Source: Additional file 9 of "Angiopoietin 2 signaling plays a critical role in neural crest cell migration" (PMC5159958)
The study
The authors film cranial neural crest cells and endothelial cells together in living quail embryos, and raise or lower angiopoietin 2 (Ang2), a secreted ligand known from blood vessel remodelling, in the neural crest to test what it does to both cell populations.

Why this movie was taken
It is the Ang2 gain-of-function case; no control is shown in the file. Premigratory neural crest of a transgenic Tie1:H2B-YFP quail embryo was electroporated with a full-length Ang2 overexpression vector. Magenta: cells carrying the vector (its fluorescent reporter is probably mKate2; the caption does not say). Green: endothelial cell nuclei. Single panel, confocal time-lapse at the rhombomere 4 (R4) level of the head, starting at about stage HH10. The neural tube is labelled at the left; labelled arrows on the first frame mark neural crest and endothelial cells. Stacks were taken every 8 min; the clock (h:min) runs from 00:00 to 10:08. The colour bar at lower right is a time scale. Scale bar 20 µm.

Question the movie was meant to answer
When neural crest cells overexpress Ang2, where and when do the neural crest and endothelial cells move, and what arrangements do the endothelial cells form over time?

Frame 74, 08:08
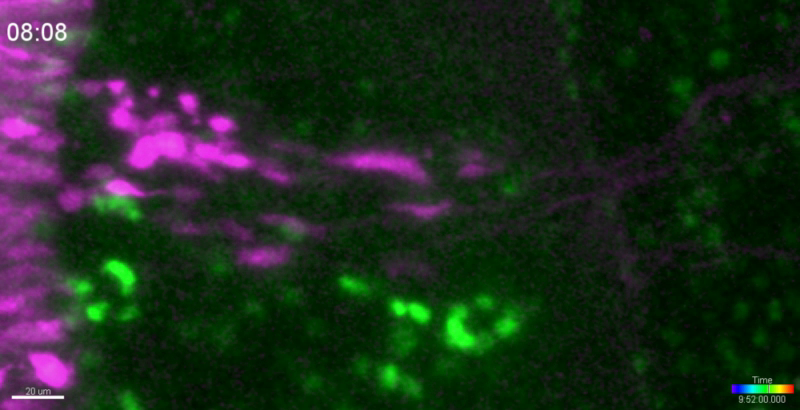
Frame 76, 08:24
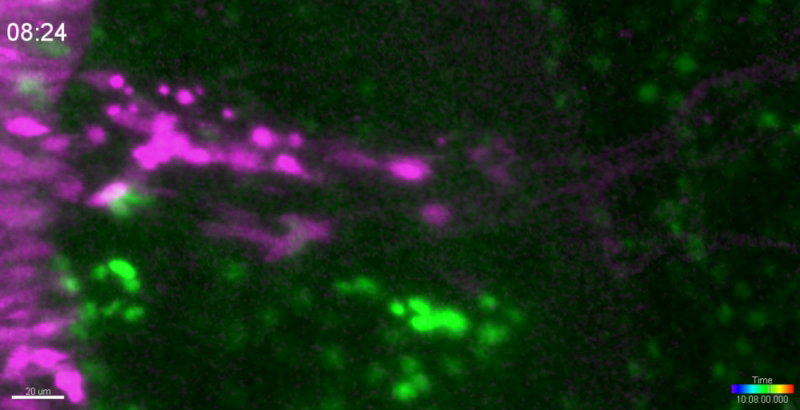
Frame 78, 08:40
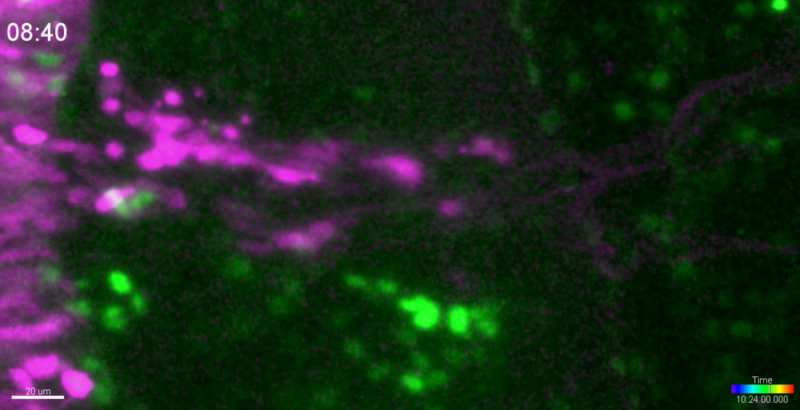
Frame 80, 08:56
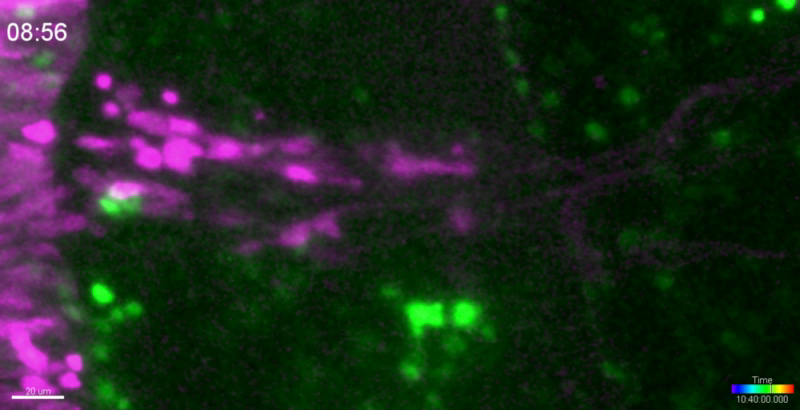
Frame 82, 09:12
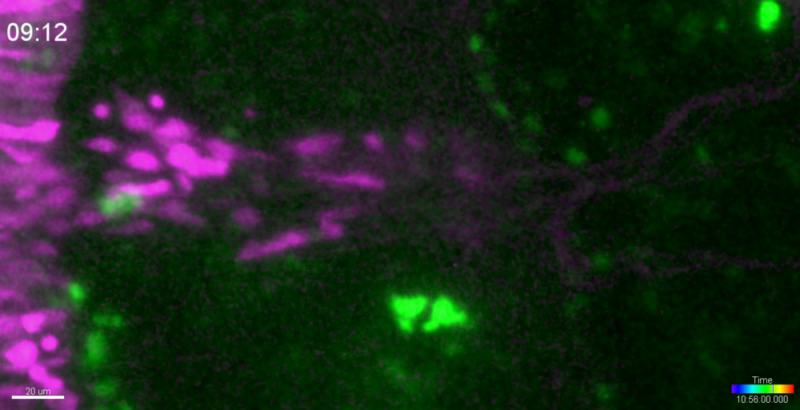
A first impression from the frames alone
Two separate endothelial groups condense to compact bright bodies over the same interval, while their dim neighbours disappear. Seen: at 08:08-08:24 both groups have many nuclei in open arcs. Through 09:04-09:36 the dimmer nuclei around and caudal to each group fade, leaving one compact two-lobed body beside the tube and one tight lobed clump laterally. Established: Ang2 can destabilise endothelial assemblies, and the outcome depends on context. Inference: a shared trigger could be diffusible Ang2 from the growing crest stream, general tissue compaction or a common depth change. The near-simultaneity across distant sites argues against two unrelated local events. The notes treat each group separately.

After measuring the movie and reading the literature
One vessel cluster collapses; the second is ambiguous
In one quail head whose neural crest overproduces Ang2, the sideways group of vessel cells gathers into a tight ball, as the authors report, but the group beside the neural tube mostly fades and breaks up before a small bright body, of only partly traceable origin, takes its place.

What cannot be tested comes first. There is one Ang2-gain movie, in two dimensions, with no matched control, z-stack or death marker. Nothing here can assign a cause, and the shared Ang2 trigger proposed by the first reader is untested.

The lateral group, one of one, does condense. Between 08:00 and 09:36 its radius falls from 51 to 20 pixels. Six bright pieces become one while the bright area stays nearly constant, and joining is visible. An earlier contraction near 07:12 reversed, so this was not one smooth event. Saturation prevents counting nuclei.

The perineural group is less clear, and a check changed my first view. In a tight box its radius does fall from 30 pixels at 08:24 to 20 at 08:56, overlapping with the lateral collapse. It rises to 28 at 09:20 and falls again. That compaction is accompanied by a fivefold loss of signal that began before the window. The brightest nucleus of 08:56, followed by component, moves toward the tube and fades outside the final body. A faint caudal smear reaches the lower edge of that body just as it brightens. Nearest-peak links, however, join the first bright peak to a dim remnant of the old group. So neither of the two lobes has a secure origin. Loss plus replacement or brightening fits better than gathering of the whole group, at about 65%.

Dim nuclei fade far away as well: the far-right count drops from 12-15 to 1-5 and stays reduced after normalising to background. Green background declines across the field. Depth, growth, attenuation or bleaching could explain this. Against a uniform optical cause, magenta contrast changes little, and a normalised rostral count rises.

None of three other movies shows paired condensation by eye, but none is a fair control. In wild-type file 2 a compact lateral cluster forms and then sprouts; in knockdown file 10 a plexus moves in.

The paper already reports the lateral event: the premature chain collapses back to the dorsal aorta, circled in Fig. 8B. The same panel's triangle marks a perineural plexus that goes from several nuclei to one body, without comment in the passages read. Figs 5 and 6 and Additional files 7 and 8 do not address endothelial grouping. Endothelial coalescence is ordinary in this quail line, and Ang2 is a known destabiliser.

I conclude that the lateral collapse is real and already published. Shared condensation is not supported, though a local perineural merger is not excluded.

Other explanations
A. Both groups condense from one diffusible Ang2 signal. For: overlapping fall in radius (frames 76-80); known destabilising action. Against: fivefold perineural loss, radius reversals, brightest nucleus excluded; 0 of 3 other movies shows it but none tests it. About 5%.
B. Both groups condense, but from ordinary morphogenesis or compaction. For: radii overlap; wild-type lateral clusters are normal. Against: as for A. About 10%.
C. Real perineural regression (death, dispersal or lost reporter) beside the lateral collapse. For: signal loss. Against: far-field dim spots also fall; a rostral cluster survives; no death marker. About 15%.
D. Small local merging: one old perineural remnant joins a caudal body. For: nearest links at 83-84. Against: the remnant must double in grey level in 8 min. Undecided; compatible with the main reading.
E. The two-lobed body is a dividing nucleus: lobes stay paired in frames 85-89. Undecided.
F. The lateral clump is only optical overlap in projection. For: 2D and saturated. Against: stepwise joining and the paper's own account. About 10%.

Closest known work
PMC5159958 (opened; source): nearest. Same embryo, same lateral collapse; its control has a compact lateral cluster that later sprouts. Left over: only the unremarked, ambiguous perineural change in this one embryo, which is not established as condensation.
PMC2939056 (opened by passages): same Tie1 reporter quail; endothelial cells coalesce into vessels; no Ang2 or paired condensation in the passages read.
PMC3628915 (opened by passages): Ang2 as vessel destabiliser in adult ischaemia; no embryo or live clusters.
PMC4293145 (abstract opening only): avian perineural plexus of the spinal cord; not a test of this.

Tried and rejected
My first perineural radius (box too large), replaced by tight boxes, which reversed that point. My claim of a wholly new perineural body, weakened by nearest-peak links. Frame repeats in 69-89 (none). Whole-image focus slip (little magenta change). Dim-spot counts as proof of cell loss (distant regions fall too; normalised rostral count rises). Files 2 and 10 as quantitative controls: some boxes caught text labels and stages differ. Three searches found no paired-condensation report; that is a limited search.

